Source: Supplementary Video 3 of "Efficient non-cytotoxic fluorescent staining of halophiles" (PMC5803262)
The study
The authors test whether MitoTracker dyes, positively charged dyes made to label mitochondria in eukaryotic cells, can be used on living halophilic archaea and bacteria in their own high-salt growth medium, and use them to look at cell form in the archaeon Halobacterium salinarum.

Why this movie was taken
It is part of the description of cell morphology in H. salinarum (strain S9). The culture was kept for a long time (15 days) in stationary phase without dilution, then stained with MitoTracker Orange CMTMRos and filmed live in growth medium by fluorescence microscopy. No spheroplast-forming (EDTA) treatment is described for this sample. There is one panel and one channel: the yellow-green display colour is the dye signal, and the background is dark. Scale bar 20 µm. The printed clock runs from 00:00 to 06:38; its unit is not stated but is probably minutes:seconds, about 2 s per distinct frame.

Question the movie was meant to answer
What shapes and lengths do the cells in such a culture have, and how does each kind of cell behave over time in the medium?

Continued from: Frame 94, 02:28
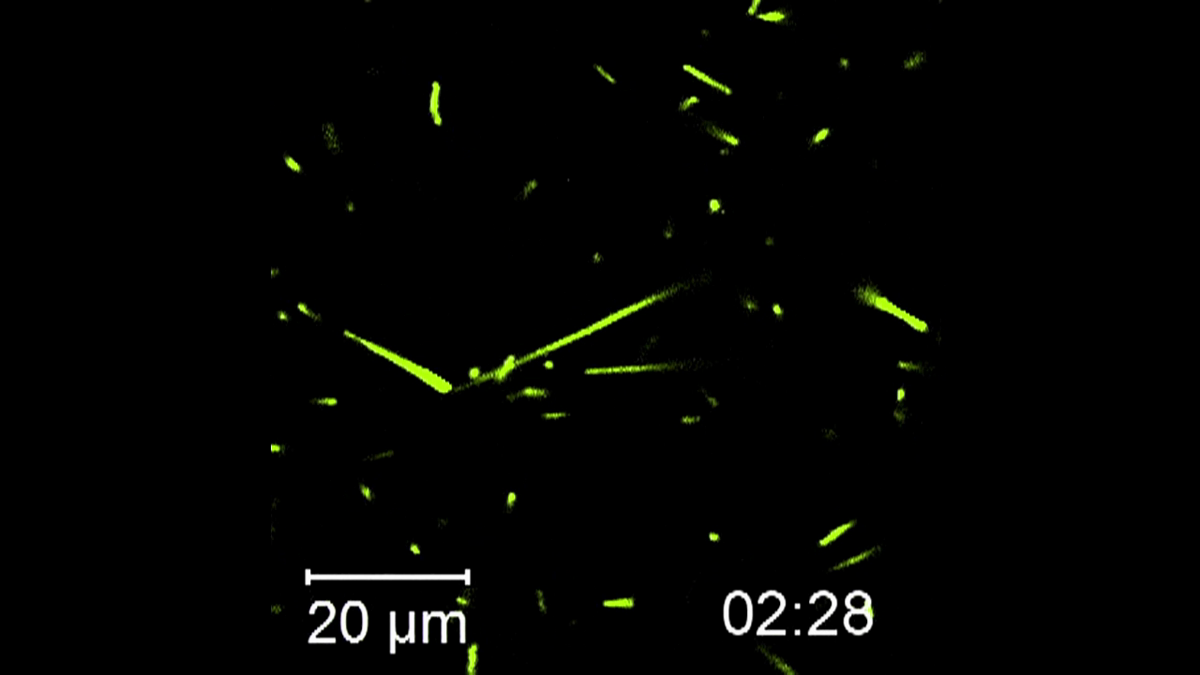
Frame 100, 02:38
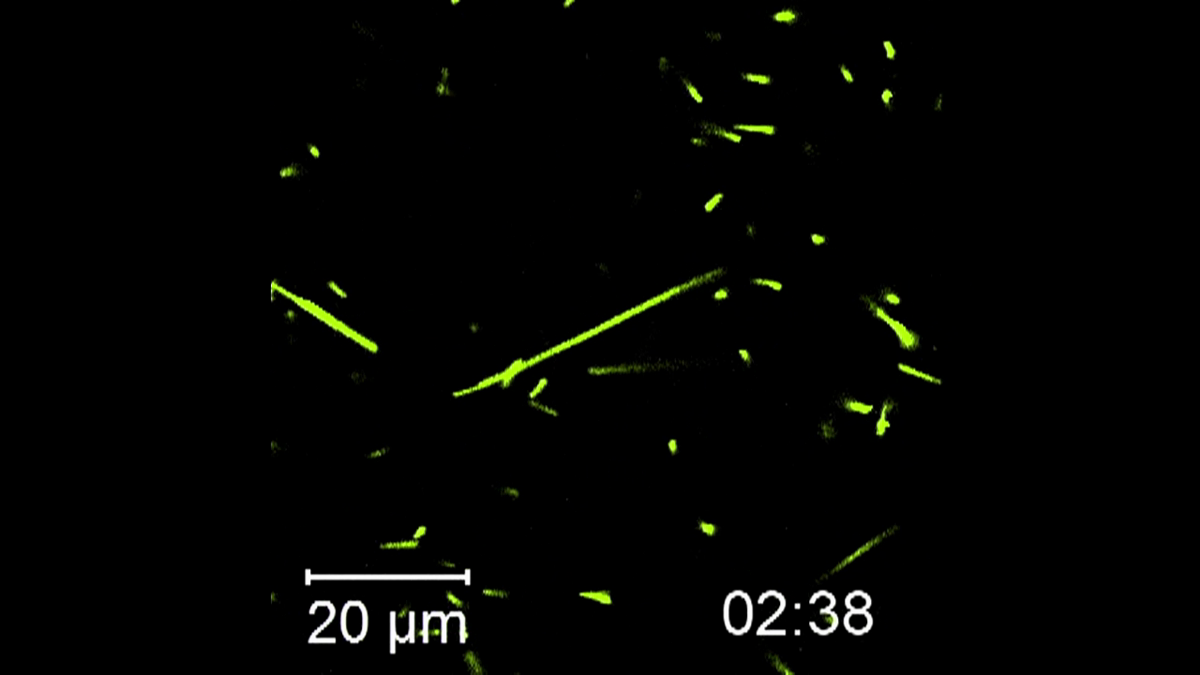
The roughly 15 µm cell swims on until its leading end reaches the edge of view. It covers about 10 µm in 10 s in fairly even steps of 0.9–1.3 µm/s along its axis, with its heading only about 4° steeper. It has now travelled some 50 µm in 56 s without visible reversal. In other work, *H. salinarum* cells swim at about 2.9 µm/s (PMC11239922) and reverse spontaneously by switching the motor (PMC2857822), so this slower pace would fit similar archaellar thrust working against a longer cell's drag.

As the swimmer leaves, the 37 µm filament keeps its position, heading and narrow tip, so the two were separate cells. A short rod stays about 7 µm from that tip, turning between crossing and lying along it; this revives local tethering there, though one encounter this brief isn't proof. The roughly 10 µm cell farther away swings through up to 20° without travelling. Nearby, two short rods meet as a branch-like shape at 02:32–02:34, then separate: transient contact, not branching. The second filament fades and returns in place.

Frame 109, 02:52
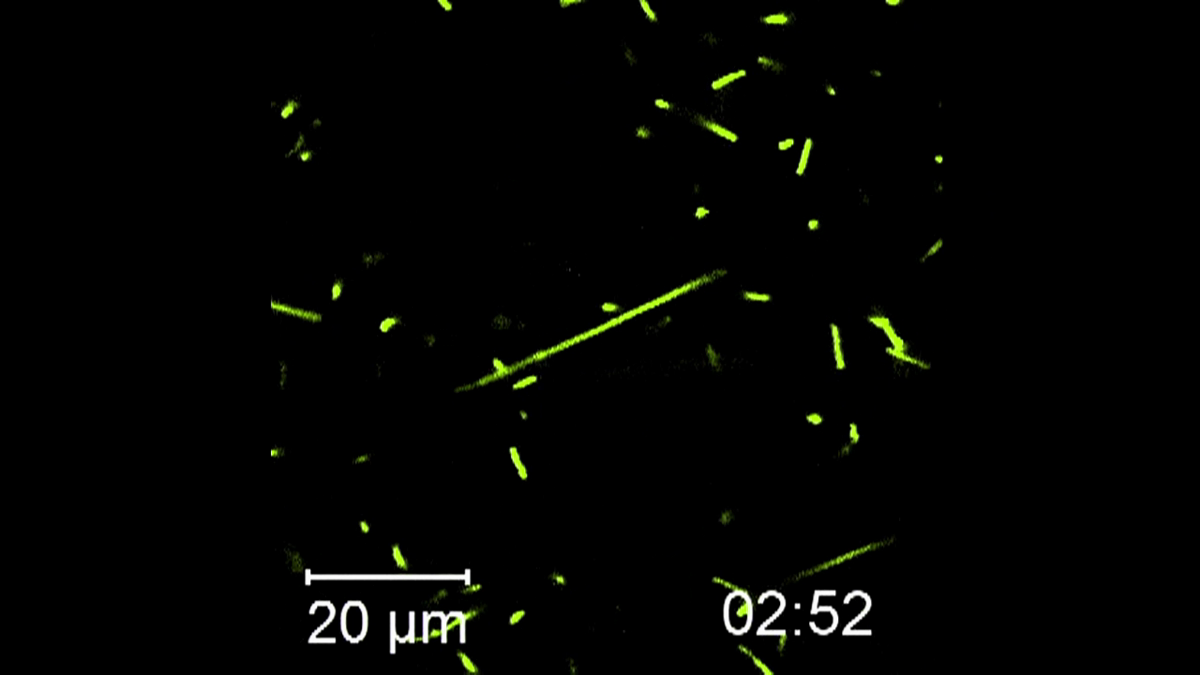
The roughly 15 µm cell probably keeps swimming as it leaves the view, but its visible trailing end now averages only about 0.6 µm/s. It advances about 8 µm in 14 s without reversing, while the visible part turns some 15–17° and fades. Weaker archaellar thrust or motion in depth could explain the slowdown. With its leading end out of sight, I can't separate them.

Contacts elsewhere still look like meetings of separate cells. At the side cluster, a roughly 10 µm cell lies straight at 02:42, swings about 40° by 02:48 to make a V with a 5–6 µm rod, then swings partly back. The two were apart at 02:42, so this isn't branching, though adhesion may prolong the contact.

The 37 µm filament turns about 1°. Short rods recur 6–8 µm from its narrow tip, which mildly supports a sticky site, but changing neighbours obscure their identity. The second filament almost vanishes from 02:46, probably by leaving focus.

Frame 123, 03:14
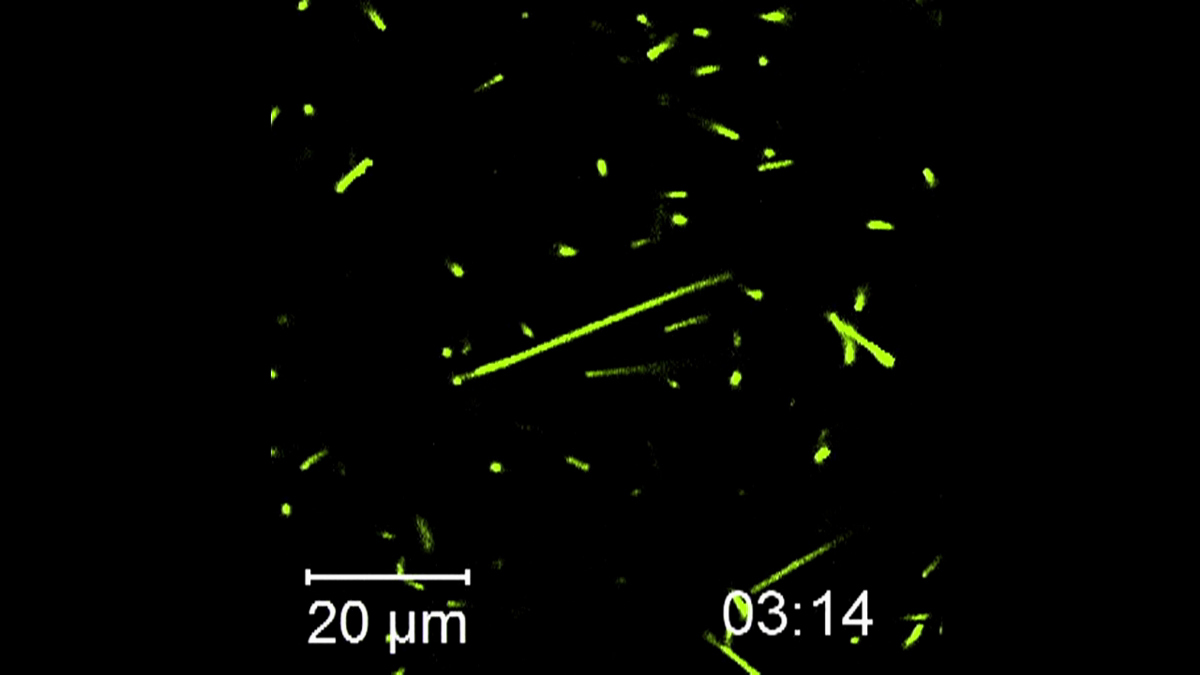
The elongated swimmer leaves the view by 03:00. Its visible trailing end moves about 4 µm between 02:52 and 02:56, near its earlier 1 µm/s, so the slowdown I inferred was probably brief or a focus effect.

The cells left behind show restraint more than travel. A rod just beyond the 37 µm filament's end opposite the narrow tip stays within 1–2 µm throughout, tilting and shortening in view as a one-end tether would allow. Another rod, farther away, keeps its sharp end almost fixed, as it has since 00:00. A second rod meets that end in a V from about 02:56 to 03:04 and is clear of it by 03:06: contact, not branching or division. At the side cluster, the 10 µm cell stays within a few micrometres while short partners rearrange around it, making a branch-like outline by 03:14. Repeated contact suggests weak adhesion, perhaps through pili or S-layers, but crowding or overlap in depth could contribute.

Well below the filaments, a thin cell of at least 16 µm swings by about 10° without travelling, and the visible end of another long cell holds its place nearby. Long, nearly stationary forms are therefore not confined to the two filaments. The 37 µm filament turns only 2–3°, and the second brightens, fades and returns in place, so it retains dye.

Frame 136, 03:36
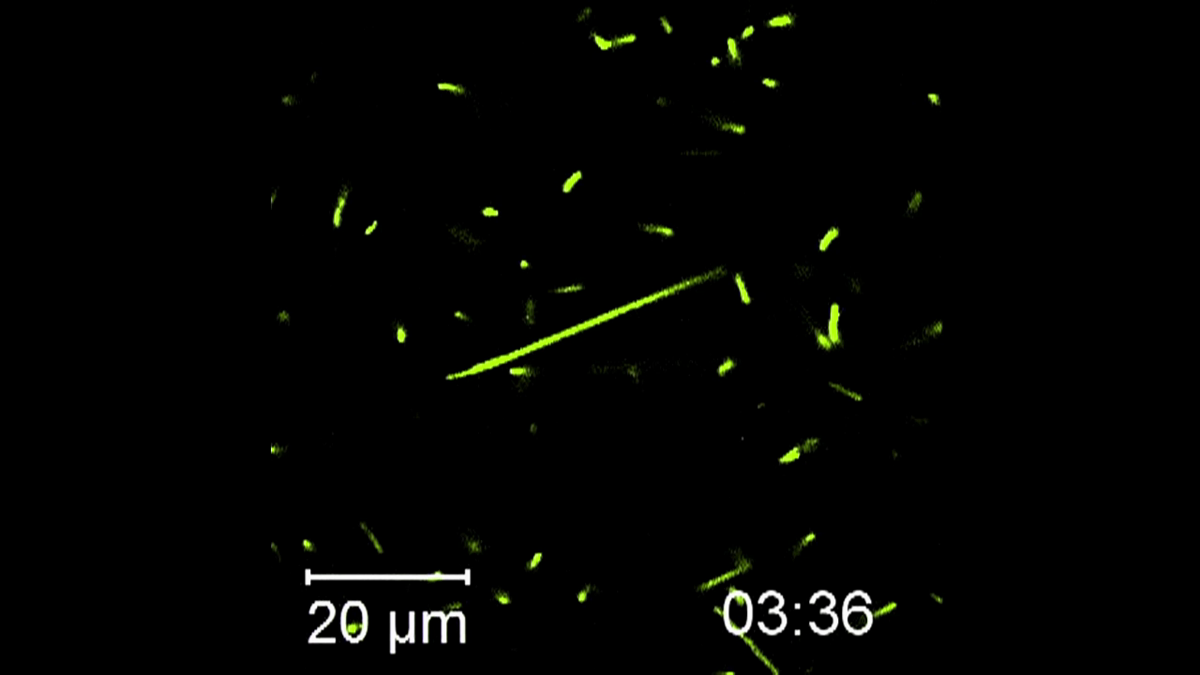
Short cells keep meeting, pairing and parting, and this interval shows how a passing cell can disguise a longer one. At the side cluster, an upright rod of about 5 µm, separate at 03:16–03:18, crosses the straight 10 µm cell; at 03:22 the long cell can still be followed faintly on both sides of it. By 03:24 only the long cell's bulbed half is sharp, so the pair looks like an angled chain, and by 03:28 only the upright rod is clear. The long cell is probably one stiff cell tilting out of focus, not two rods joined end to end. By 03:36 another V forms there.

Well below the filaments, the thin long cell shows about 17 µm at 03:24 and meets the end of another long cell in a wide V until 03:28. It then leaves focus while the other stays, so long forms make such contacts or overlaps too.

The rod beyond the 37 µm filament's end swings about 50° steeper by 03:36, while its near end stays within 2–3 µm. That further supports a flexible one-end tether, driven by thermal motion or archaella.

The filament itself barely turns, and its narrow tip remains after a compact body there disappears, favouring a true taper. The second filament nearly fades out, probably by leaving focus.

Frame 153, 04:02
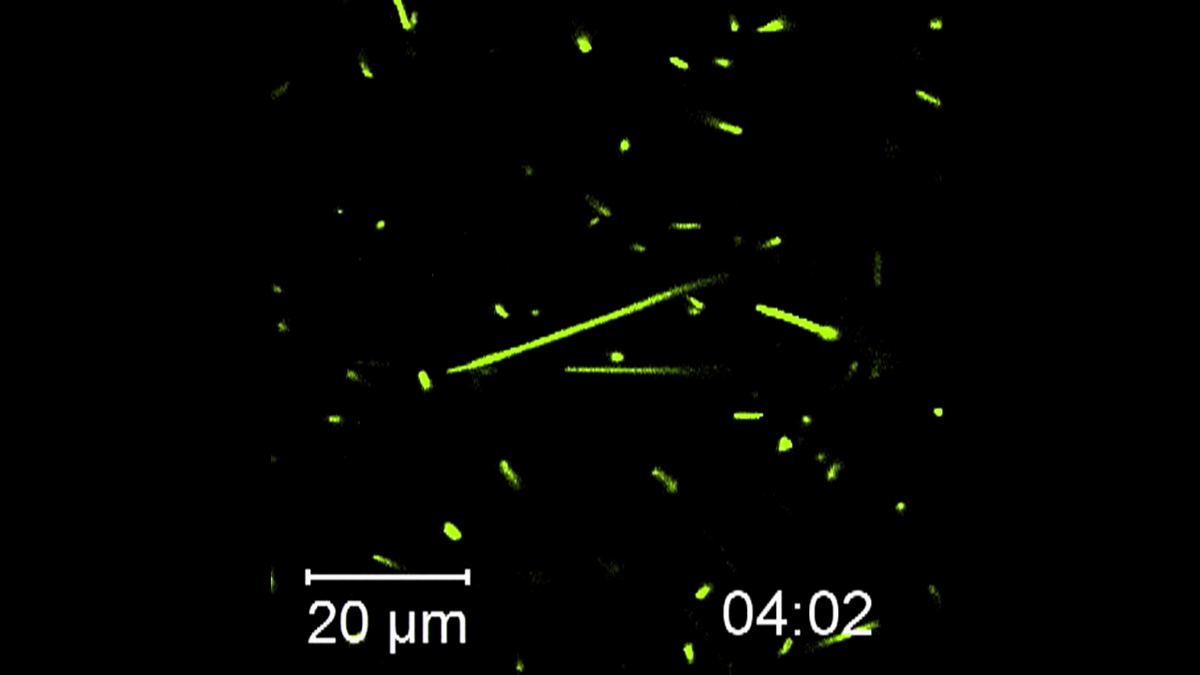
At the side cluster, an elongated cell tips up into the focal plane while one end stays held. Its sharp end appears alone at 03:40, the body emerges trailing out of focus, it swings about 25° between 03:52 and 03:58, and by 04:02 it lies level as one straight rod of 10–11 µm. That end shifts only 2–3 µm, which suggests a flexible one-end tether. This supports one genuine long cell. The bulb at its held end persists, and may be a swollen pole or an attached short cell. Beside it, a second elongated cell, at least 9 µm, tips into focus from 03:38 and sinks out again by 03:50, so depth hides long cells here too.

The rod beyond the 37 µm filament's far end is gone by 03:40, so I should weaken that tether claim. A rod a few micrometres farther out keeps its sharp end and tilt throughout, a better case. Short cells lie against the filament's near end until 03:52, then separate: its bulge was overlap, not budding. The filament turns only about 2°, and the second regains focus at its near half, dye retained.

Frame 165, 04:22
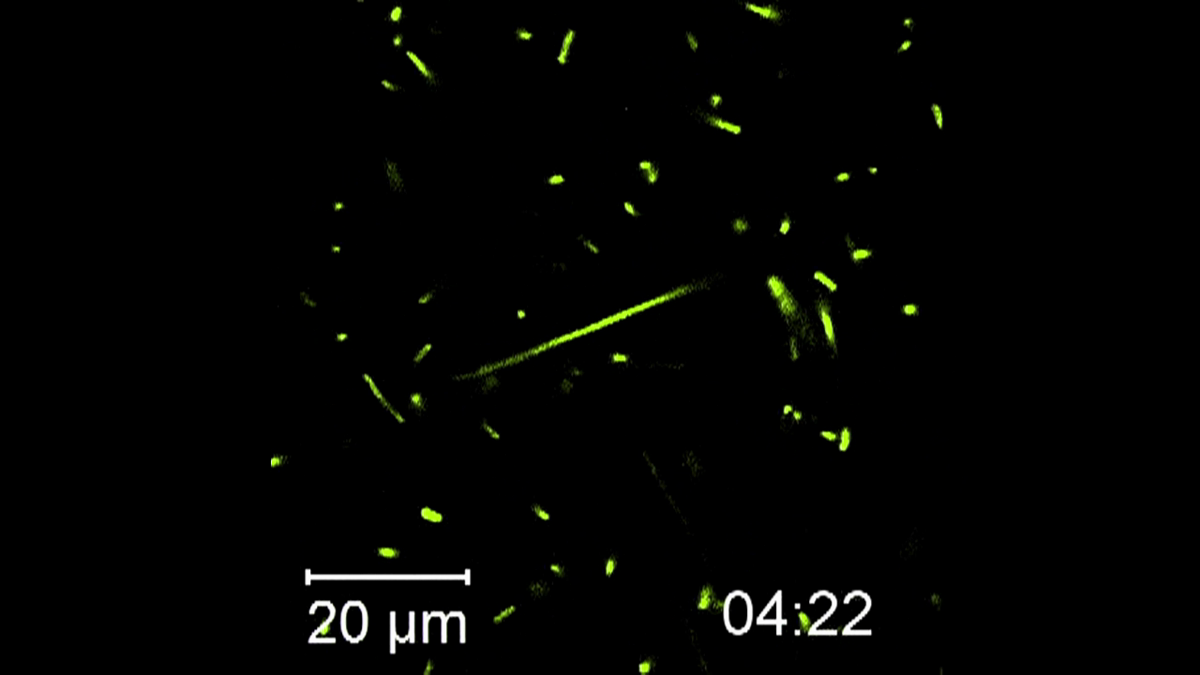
The side cluster's 10–11 µm cell now pivots about its middle, so I should correct the one-end tether: both ends travel nearly 4 µm in opposite directions while its centre moves about 1 µm. It turns roughly 45° by 04:08, holds that heading, then fades. By my estimate thermal motion would usually turn it less in 6 s, so archaellar thrust may contribute. A fainter elongated neighbour, if it's the same cell throughout, turns similarly, so local stirring is also possible.

A rod at the 37 µm filament's far quarter keeps its site until 04:16, looks like a side branch, then is gone by 04:18. That favours contact over budding. The rod beyond that end still keeps its sharp end and tilt, probably anchored to the glass.

Another thin cell, at least 16–17 µm, appears below the second filament from 04:12 and fades by 04:22, so depth hides some long forms. The second filament also leaves focus, while the 37 µm one turns 2–3°.

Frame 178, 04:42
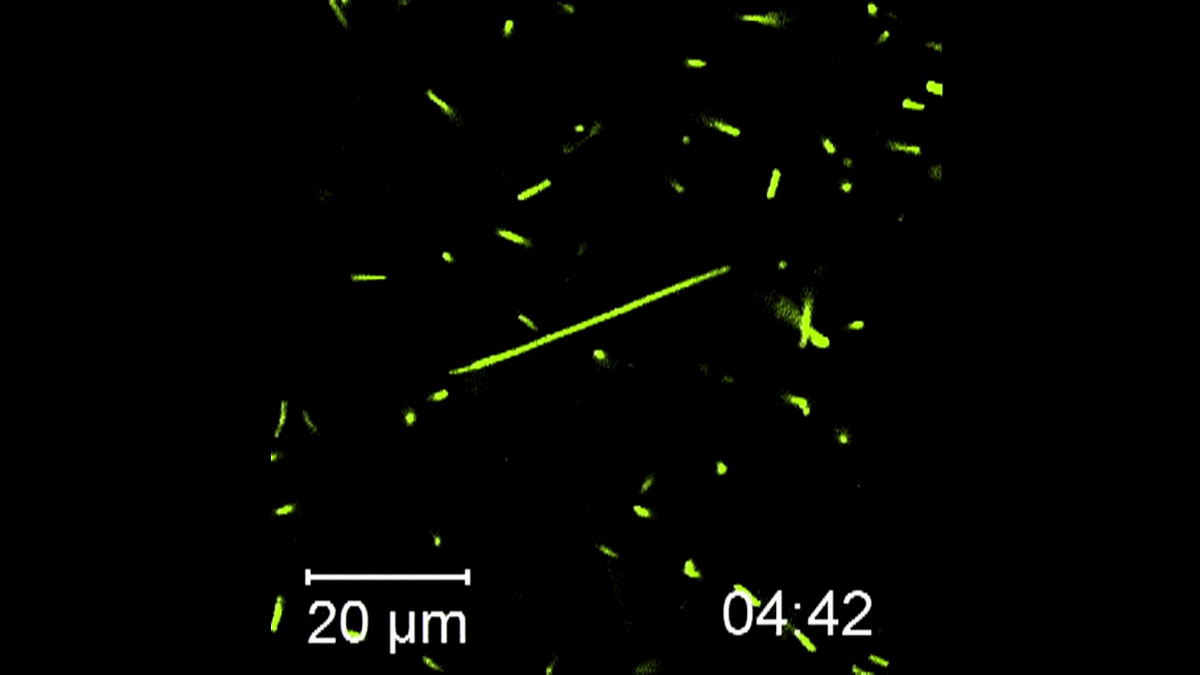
At the side cluster, the 10–11 µm cell tips in depth like a see-saw, supporting a pivot near its middle rather than a tether at one end. The end that was sharp at 04:22 blurs while the opposite end sharpens by 04:28, yet its centre moves only about 1 µm. A steep rod meets the newly sharp end and they hold a V until 04:40; by 04:42 the rod crosses beyond it. This favours contact or overlap over branching, with weak adhesion possible.

The 37 µm filament levels again by 04:40, sharp from narrow tip to far end, with length and heading unchanged: no growth, bending or division is evident.

Beneath its middle, what seems to be one short cell tumbles but drifts only about 2.5 µm in 20 s, consistent with thermal motion without swimming or a tether. The rod beyond the far end keeps its sharp end and tilt, further supporting anchorage. By contrast, a 7 µm cell near the narrow tip disappears within 2 s, probably into depth.

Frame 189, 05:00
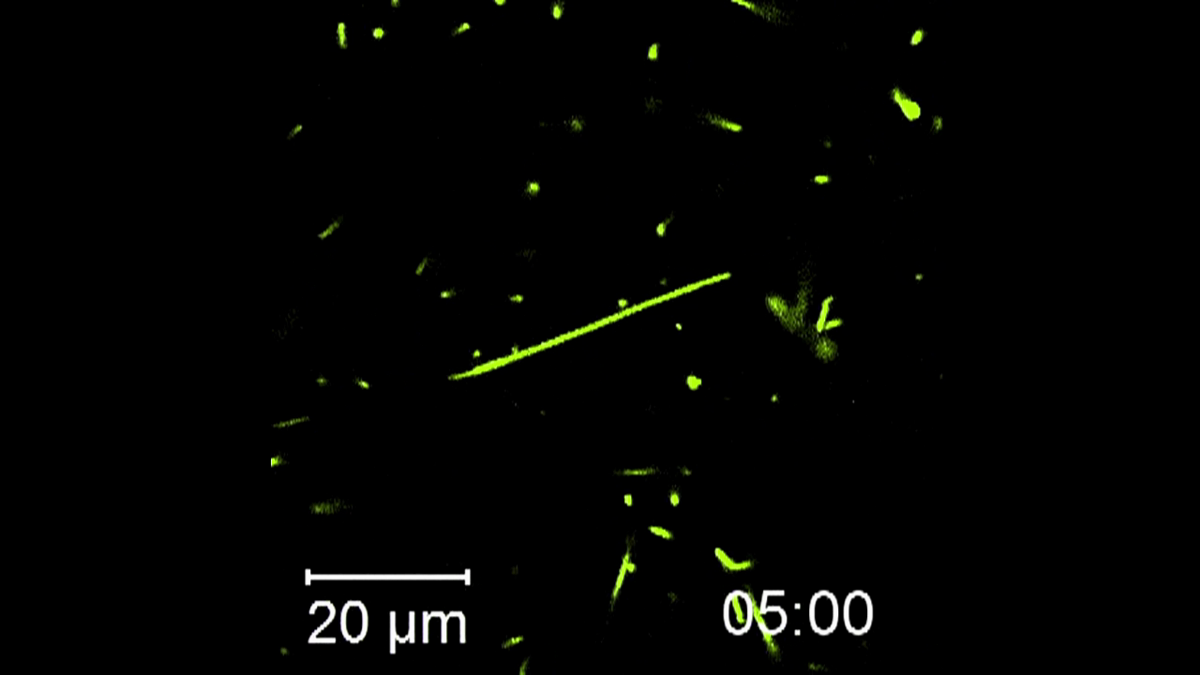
A thin filament below the 37 µm one, either the second filament or the 16–17 µm cell seen earlier, tilts back into focus. Up to about 14 µm of it shows at 04:46, its lower part sharpens by 04:56, and it swings roughly 25° by 05:00, most of that after 04:50. It doesn't travel, so thermal rotation is enough to explain this. A compact body stays beside it within 2–3 µm, clears it by over 1 µm at 04:56, then overlaps it again, which favours a loose tether or repeated contact over budding. A short rod also crosses its upper end as a T at 04:54 and is off it by 04:56.

The side cluster's 10 µm cell keeps rocking in depth: blurred at 04:50, level and sharp at 04:54, blurred again, with little change in heading or position. This supports restraint near its middle.

The 37 µm filament holds its heading. The bumps along it at 05:00 are probably passing cells. The rod beyond its far end remains fixed, still the best case for anchorage.

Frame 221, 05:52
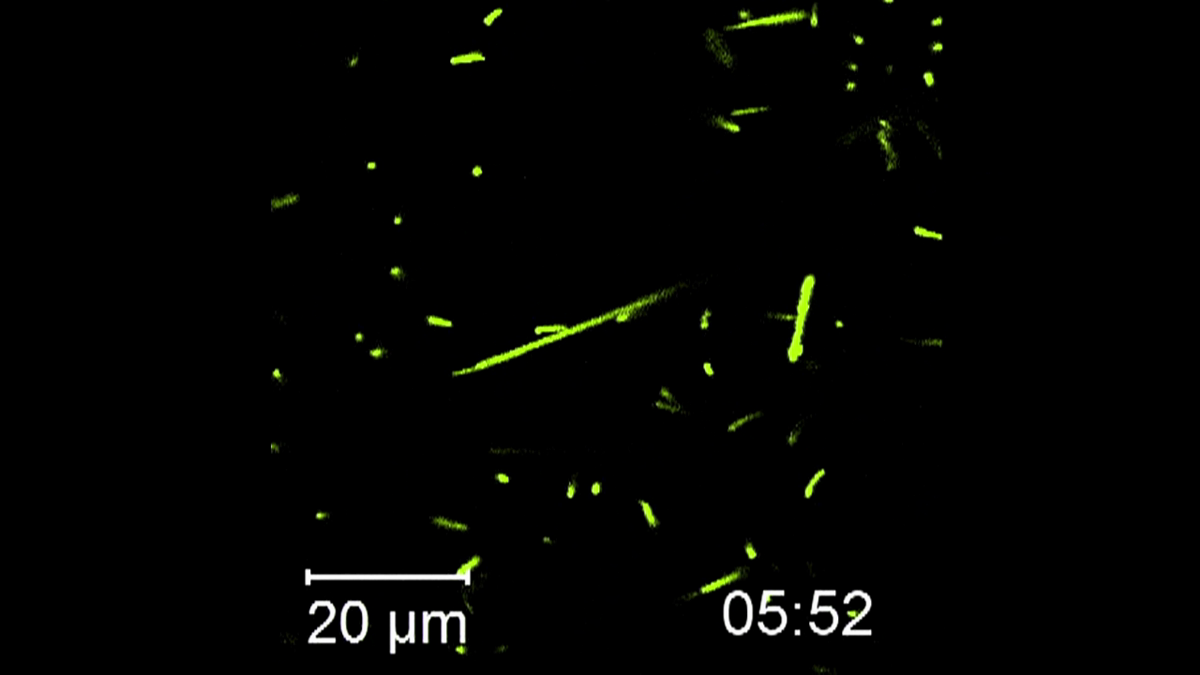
The side cluster's roughly 10 µm cell turns substantially while keeping its place, which supports restraint near its middle. It swings about 25° by 05:34, a further 40° by 05:44, then barely turns, and lies level at 05:52. Its centre shifts only about 1 µm, and its length is unchanged. Bursts of archaellar thrust or local stirring could cause the uneven rotation; thermal motion is also possible.

A blurred elongated cell that formed a V with it departs, so that was contact rather than branching. If I am following one cell, it travels nearly 20 µm by 05:44, pausing midway and finishing roughly along its axis, so it may be a second slow long swimmer.

The rod beyond the 37 µm filament's far end blurs and sharpens repeatedly from 05:28 to 05:50 without leaving its site, suggesting a flexible anchor. At 05:52 a short rod lies against its sharp end. The filament swings about 3–4° by 05:12, then returns by 05:22; its far end fades while a short rod lingers against its far half. Below it, a thin 16 µm cell levels at 05:18, then fades, probably by tilting.

